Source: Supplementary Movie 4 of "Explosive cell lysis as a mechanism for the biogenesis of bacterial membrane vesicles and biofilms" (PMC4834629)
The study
The authors film live biofilms of the rod-shaped bacterium P. aeruginosa to learn how DNA, proteins and membrane vesicles come to be outside the cells. Many of their other movies use fluorescent stains and excitation light.

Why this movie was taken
It is a control for the imaging itself. Strain PAK (no mutation stated) grows as an interstitial biofilm, a layer between a coverslip and a slab of gellan gum-solidified nutrient medium, usually incubated at 37 °C for 4–6 h before imaging. There are no fluorescent stains, antibiotics or fluorescence excitation. Images are phase contrast only (Olympus IX71, ×100 objective): cells look dark on a grey background, and no colour or marker is used. The caption says there are two time-series; they seem to be shown one after the other, so the field may change partway, but this is unsure. The printed clock (min:s) reads 00:00 on the first frame and 01:48 on the last; 55 frames, about 2 s apart if the clock is continuous. Scale bar 1 µm.

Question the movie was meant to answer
Without stains or fluorescence excitation, does the shape or state of individual cells change over time, and if so how and how fast?

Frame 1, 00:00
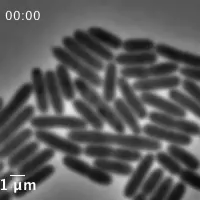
A raft of P. aeruginosa is spreading as a packed single layer between glass and gellan gum, and in this frame every cell keeps a rod outline. Each rod's shape is held by a thin peptidoglycan wall, between the inner and outer membranes, that resists turgor pressure. Phase contrast reads the dense cytoplasm as dark, so a cell that lost its wall should round up, and one that lost its contents should turn pale. I see no spheres, pale ghosts or debris.

Most cells are evenly dark, but one interior rod about 4.5 µm long is not: it has a dense pole, a pale stretch behind it, and a second dense patch beyond midcell. Its outline is straight, so its wall probably holds while its cytoplasm is unevenly packed, perhaps by condensation, early damage or division. A slender marginal rod is milder, with a dense pole and one dense patch.

The population looks to be growing: most rods are about 2–4 µm long, several narrow at midcell as if dividing, and one interior cell reaches about 6 µm, probably before separation. Neighbours lie side by side in small aligned groups, as expected when rods grow and move in a confined layer; in interstitial biofilms, type IV pili drive this spreading.

The experiment asks whether cells lose shape or integrity by themselves, with no dye or excitation light to stress them. A known route is the endolysin Lys, encoded in a pyocin gene cluster, which degrades the wall from within [PMC8131026]. A single frame cannot show whether the uneven rod has begun that.

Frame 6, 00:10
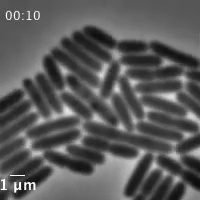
The rods are moving and realigning, but none has changed shape or state. The roughly 6 µm cell slides lengthwise by about 1 µm, while a shorter rod just below it travels about 2 µm the opposite way, mostly after 00:04. Beside them, a slanted rod pivots to lie parallel to its neighbour between 00:02 and 00:06, and a rod at the raft's margin pushes outward. A cluster at the lower edge barely shifts, so this is not stage drift.

Growth is too slow to explain this: even with a 30-min doubling time, a 4 µm rod would lengthen by only about 0.02 µm in 10 s. Speeds near 0.1–0.2 µm/s fit twitching, in which type IV pili extend, attach and retract, although some rods are probably just pushed by neighbours.

One constricted cell now bends at its midcell, suggesting that its daughters are nearly separate. The uneven interior rod is carried about 0.6 µm by its neighbours, yet its dense pole, pale stretch and dense central patch stay the same and it does not widen. So its uneven cytoplasm is a steady state over 10 s, not a passing flicker, and its wall still bears turgor. The other rods I can follow keep their outlines too.

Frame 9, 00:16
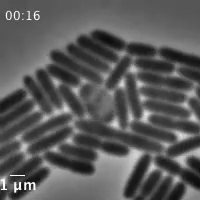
The uneven rod in the raft's interior has lost its shape, probably because its peptidoglycan wall failed. At 00:12 it is still a rod about 4.5 µm long, with the same dense pole and pale stretch it has carried since 00:00. By 00:14 its middle has widened and paled, and by 00:16 it is a shorter, pale, rounded body over 2 µm wide, with darker remnants at the former poles. Without a wall, turgor would drive the membranes to balloon. The paling means its cytoplasm is diluted by water entry, leaking out, or both; I cannot yet tell whether the envelope is still sealed.

A steady uneven phase of at least 12 s thus ended in a collapse of 2–4 s. Whatever disturbed the cytoplasm came before the wall gave way, though one cell cannot show that it was the cause.

Touching neighbours shift and pivot but stay dark rods, so the trigger looks cell-specific rather than a shared stress. An endolysin cutting the wall from within fits, but is unproven here. Dye and fluorescence excitation are ruled out as causes.

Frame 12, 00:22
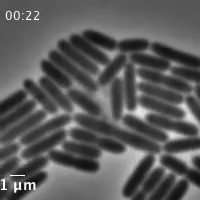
The rounded cell has burst, completing explosive lysis: its swollen envelope gave way between 00:16 and 00:18, leaving only a grey smear with a few faint darker scraps where the body had been. By 00:20 most scraps are gone, so the cell went from rod to lysed in about 6 s. A sealed but diluted cell would have kept an outline, so rupture now explains the loss of contrast. It must have released cytoplasmic contents, including protein and probably DNA, though phase contrast identifies neither. Torn membranes can reseal into vesicles in other work; none is resolved here.

The neighbours quickly take up the vacated space. The rod on one flank pivots and moves nearly 1 µm into it by 00:22, while the adjoining rods shift and realign, probably through pili, pushing and relief of crowding. A grey residue persists in the narrowed gap. All the surrounding rods stay dark and intact, so the released contents have not visibly harmed them within 4 s.

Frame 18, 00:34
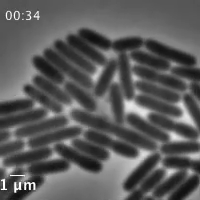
Two mechanical rearrangements dominate here, and no second cell lyses. Around the lysis site, neighbours keep refilling the space: the slanted rod steepens by about 10° while sliding about 0.5 µm toward the gap, and two upright rods shear past each other, one moving about 0.6–0.7 µm away from the gap and the other about 0.3 µm into it. A grey residue persists between them. All the bordering rods stay dark about 16 s after the rupture, which strengthens the case against rapid harm from the released contents.

The second change is abrupt and farther off: a block of aligned rods at the raft's edge turns together by about 15°, mostly after 00:30, while two adjacent members slide roughly 1 µm past each other. The constricted pair beside them is displaced by about as much, and a marginal rod tilts. Such a late, cooperative jump probably reflects pilus pulling released through close packing, rather than a direct effect of the lysis about 14 s earlier. The slender marginal rod that was mildly patchy from 00:00 still is, and it keeps its shape, so I cannot call its unevenness a new change or a sign that it will lyse.

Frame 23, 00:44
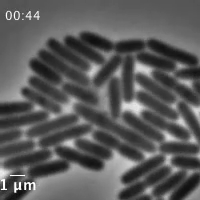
No second cell lyses; the raft rearranges in abrupt steps. On the side of the lysis site away from the free margin's aligned block, a constricted, dividing cell slips lengthwise out of a packed stack, moving only slightly by 00:42, then nearly 1 µm more by 00:44. It tilts by about 15°, and the two rods beneath turn with it. Its two halves move together, so they are probably still joined. Earlier, between 00:38 and 00:40, another group below them swung by a similar angle. Such pauses and jumps fit retracting type IV pili loading a jammed layer until contacts give way, though the pili are invisible here.

The gap opened by the slipping cell is bright, whereas the lysis gap is still grey 26 s after rupture, which suggests that cell material remains trapped there. Its bordering rods shift but stay dark and intact, and the patchy marginal rod keeps its shape.

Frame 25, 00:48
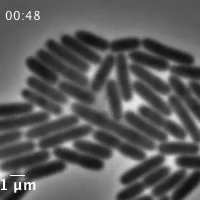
The constricted cell keeps pulling out of its stack and the raft closes behind it; no second cell lyses. Its trailing pole moves about 1 µm farther by 00:46, then slows, as expected if the contacts holding it have given way to pilus tension. Its axis steepens by roughly 15°, yet the two halves still travel together, so they probably remain joined.

The two rods beneath it move about 0.5 µm toward the vacated space over both steps, and a slender neighbour also shifts inward. Such a coordinated response is probably crowding relief, with pili or pushing neighbours closing the gap. By 00:48 the margin of the raft has also slid about 0.3 µm toward the aligned block, while rods at its base barely move, so force is being passed from cell to cell.

Near the lysis site, the slanted rod swings steeper and the two upright rods tilt, but all stay dark and intact. The site is still grey 30 s after rupture, which continues to suggest trapped cell material. The patchy marginal rod is unchanged.

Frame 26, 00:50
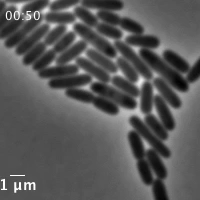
The system shown is now a different part of an interstitial biofilm, because no cell or neighbourhood carries over from 00:48. This starts the second time-series, so the 2 s clock step measures no biological change. The first series ended with one explosive lysis, and its other visible cells remained rods.

Here a packed raft narrows into a chain one to three cells wide, with rods mostly aligned along it. In other work, twitching cells in interstitial biofilms form such trails, but one frame cannot show which way these cells are moving.

Every cell is still a rod, but one about 3.3 µm long, near the raft's margin just before the chain, has dark poles and a paler, mottled middle. Its outline is straight and not clearly swollen, so its wall probably still holds while its cytoplasm is unevenly distributed. The earlier cell looked patchy before collapsing, making this one a candidate for lysis. However, two other rods also have darker ends, so unevenness alone does not establish commitment.

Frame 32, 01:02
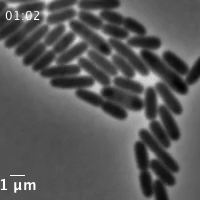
The candidate rod holds its uneven state and then, near the end of this interval, probably begins to lose its wall's support. From 00:50 its dense cytoplasm sits in two polar caps with a paler middle. The middle pales only slightly, while its dark central patch fades, clearly by 01:00. The cell shortens by nearly 10%, to about 3 µm, and its middle looks slightly broader only at 01:02. Turgor stretching a weakened wall would produce this, with water entry diluting the middle, although leakage could also pale it. The first cell also stayed uneven for at least 12 s as a rod. In the same study's pyocin-reporter movie, a cell looks dense-poled and mottled for 30 s before it rounds. Yet two other rods here with darker ends keep their shape, so uneven density alone is a poor predictor.

Between 00:56 and 00:58 the jam slips: the candidate and rods along the same margin jump forward about 0.5–0.9 µm, while several interior rods recoil about 0.2–0.3 µm, helping to open a bright gap. The chain itself advances about 1 µm over the interval, near 0.1 µm/s, as twitching would allow. The jump precedes the last changes by 2–4 s, so shear could have stressed a weakened wall, but the unevenness came first and rods making the same jump stay intact.

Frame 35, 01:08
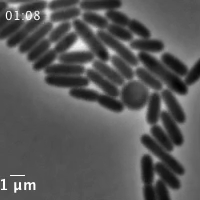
The candidate rod loses its shape and becomes a sphere, so its peptidoglycan wall has almost certainly failed. It goes from a roughly 3 µm rod at 01:02 to a broad ovoid at 01:04, still with dark polar remnants, then to a smooth body about 1.8 µm across by 01:06. So the slow patchy phase ended in a collapse as fast as the first cell's. The caps disperse as turgor probably draws in water and dilutes the contents, and the projected area grows modestly. Mixing is incomplete, though: one side of the sphere stays denser than the other to 01:08. The outline stays sharp, so the membrane probably still holds. The first cell burst within 2 s of rounding; this one persists slightly longer.

A short adjoining rod pivots at 01:04 and moves about 1.3 µm, closing the bright gap, probably pushed partly by the swelling. Deeper in, a long interior rod slides back by about 1 µm and another pivots by about 30°, opening a new gap, while the chain keeps advancing. All remain intact, favouring a cell-specific cause such as an endolysin, still unproven, over mechanical pulling.

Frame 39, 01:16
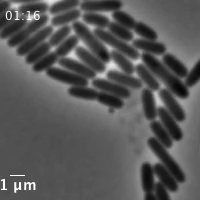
The sphere bursts within one 2 s step: sharply outlined at 01:08, it is gone by 01:10, completing a second explosive lysis without stain or excitation. Rod to rupture took about 8 s, against about 6 s for the first cell, and in both an uneven rod phase of at least 12 s came first. Its diluted contents escape mainly through the raft's open side, forming a faint smear nearly 3 µm long at 01:10 and about 4 µm at 01:12, with little spread afterwards. A compact dark particle, about 0.4 µm across, appears beside the smear, travels about 1.2 µm along the raft's margin by 01:14, then lodges near a neighbour's pole; it could be a resealed membrane fragment or condensed cell material, which phase contrast cannot distinguish.

The pressure release rearranges the raft almost at once. By 01:10 two bordering rods have swung about 20° and pushed toward the vacated space, and a rod behind them has pivoted by about 30°; later shifts are smaller. The lower chain advances about 0.5 µm further. All surviving cells remain dark rods, so released contents again cause no visible harm within 6–8 s.

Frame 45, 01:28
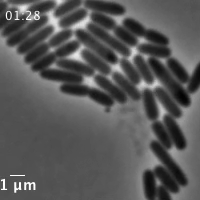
No third cell lyses; the raft is rearranging around the lysis site. The two rods bordering it on the raft side keep pivoting together, each by about 20–25° and mostly between 01:20 and 01:26, so they now point into the vacated space. This turn is much slower than the recoil at rupture and probably reflects pili and crowding rather than released pressure.

Deeper in, neighbours slide past one another in opposite directions: the rod with one dark pole advances about 0.5 µm, while the long rod beside it retreats by a similar distance, mostly after 01:24. A short rod also backs away, opening a bright gap at the base of the chain, whose advance has slowed. Opposed movements suggest individually acting pili. The dark-poled rod stays intact, so a dense pole alone does not predict lysis.

The faint smear remains 18 s after rupture. Free protein should diffuse away within seconds, so this is probably membrane fragments or entangled material. The compact particle shifts slightly with the retreating marginal pair, perhaps loosely attached.

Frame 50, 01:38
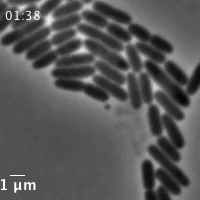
No third cell lyses, and the rod with one dark pole still carries turgor. Its middle pales a little by 01:38, but its width does not measurably increase and its length stays near 3.3 µm, whereas the second lysing cell shortened and broadened before collapse. It also moves about 1 µm toward the chain, half of that in the last 2 s, without losing shape. Its dense pole is probably simple cytoplasmic unevenness.

Two short rods ahead of it shear apart: one retreats about 0.8 µm while the other advances about 1.3 µm, filling the bright gap. The upper chain rods also advance, one by about 1 µm, but a rod on the lower chain's margin backs up by nearly 0.7 µm, mostly after 01:34, so the chain is being squeezed from both ends. Opposed motion again suggests individually acting pili. The jam then gives way: between 01:36 and 01:38 a rod at the lysis site swings about 30° to align with the advancing rod, and two rods on the raft's other flank turn inward by about 20°.

The smear persists 28 s after rupture. The compact particle now lies free as the marginal pair retreats, weakening my suggestion that it was attached.

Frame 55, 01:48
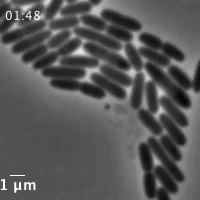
The movie ends with no third lysis. The dark-poled rod keeps its straight outline and its length near 3.3 µm, and it has now had a dense pole for 58 s without collapsing. Its uneven cytoplasm is not a sign of imminent lysis.

The chain is partly reversing. Its lower marginal pair backs toward the raft by about 1.1 µm, mostly before 01:44, and the long rod beside it follows by about 0.4 µm, mostly after 01:44. Rods on the raft's outer flank advance by up to nearly 1 µm, and one upper chain rod still moves forward. Caught between them, a rod at the chain's base swings about 30°, mostly by 01:42, probably buckling under this compression, with pili supplying the force.

The compact particle stays put as the marginal pair retreats; a free particle this small should jiggle away, so it is probably stuck to gel or glass. The smear remains 38 s after rupture.

So, without stain or excitation light, individual rods rounded and burst in about 6–8 s, while the neighbours that stayed in view survived. An endolysin remains the likely, unproven cause, and two events give no lysis rate.

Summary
P. aeruginosa lives here as a confined single-layer raft. Each rod's wall holds turgor, and cells move in stops and jumps that fit pilus-driven twitching plus pushing by neighbours. In the first series (00:00–00:48), an interior rod with a dense pole and pale stretches is already uneven at 00:00 and keeps that pattern as a rod to 00:12. It widens by 00:14, rounds by 00:16 and has burst by 00:18. Neighbours move into its space by 00:22.

The second series starts at 00:50 in another field. A rod with dark poles and a mottled middle pales and shortens slightly until 01:02, becomes ovoid at 01:04 and spherical by 01:06, then disappears between 01:08 and 01:10. It leaves a smear and a compact particle, both present at 01:48, while the raft rearranges and its chain advances, then partly retreats. The likely sequence is wall failure, swelling under turgor, then membrane rupture and release of contents. The pyocin-cluster endolysin Lys drives such lysis in other work [PMC8131026], but this movie does not identify the trigger.

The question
Yes: without stain or fluorescence excitation, individual cells change from rod to round body and then explode. The movie shows this clearly, once per series: rod at 00:12, rounded at 00:16, burst by 00:18; and rod at 01:02, sphere at 01:06–01:08, gone by 01:10. Rod to rupture takes about 6 and 8 s at 2 s sampling; rupture itself takes one step or less. Dye and fluorescence excitation are therefore not required. Transmitted light and confinement were still present, so their effects are untested. The movie only partly explains the process: it cannot identify the trigger, released DNA or vesicles, and two events give no frequency. Nor is quick rupture a rule: in the study's stained Supplementary Movie 3, one round cell persists for almost 5 min.

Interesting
First, both lysing rods had uneven cytoplasm for at least 12 s beforehand (00:00–00:12 and 00:50–01:02), with no sphere yet formed. This could be early wall or membrane damage, or condensed contents. A cell in the study's pyocin-reporter movie looks similar for 30 s before rounding. Confidence that it precedes lysis is moderate, but that it predicts lysis is low: a patchy marginal rod survives the first series and a dark-poled rod survives from 00:50 to 01:48. Scoring cytoplasmic density in many rods, in wild type and endolysin mutants, would test its predictive value.

Second, the smear and particle remain 38 s after rupture. They could be membrane fragments, vesicles or DNA-entangled material held by the gel; in the study's TOTO-1 movie, stained DNA stays around the lysis site. Persistence is clear; composition here is unknown. Membrane and DNA stains added after lysis, DNase treatment, or correlative electron microscopy would help.

Third, neighbours recoil at the second rupture (by 01:10), and groups jump together without a rupture (00:30–00:34, and 00:56–00:58, when marginal rods leap forward as interior rods recoil). Lysis may locally relieve crowding while pili load a jammed layer. The second jump came about 6 s before a cell rounded, so shear on a weakened wall is possible, though rods making the same jump survived. Confidence is moderate for recoil, lower for pili. Comparing pilA and pilT mutants, and using laser ablation to mimic lysis, would separate these forces.

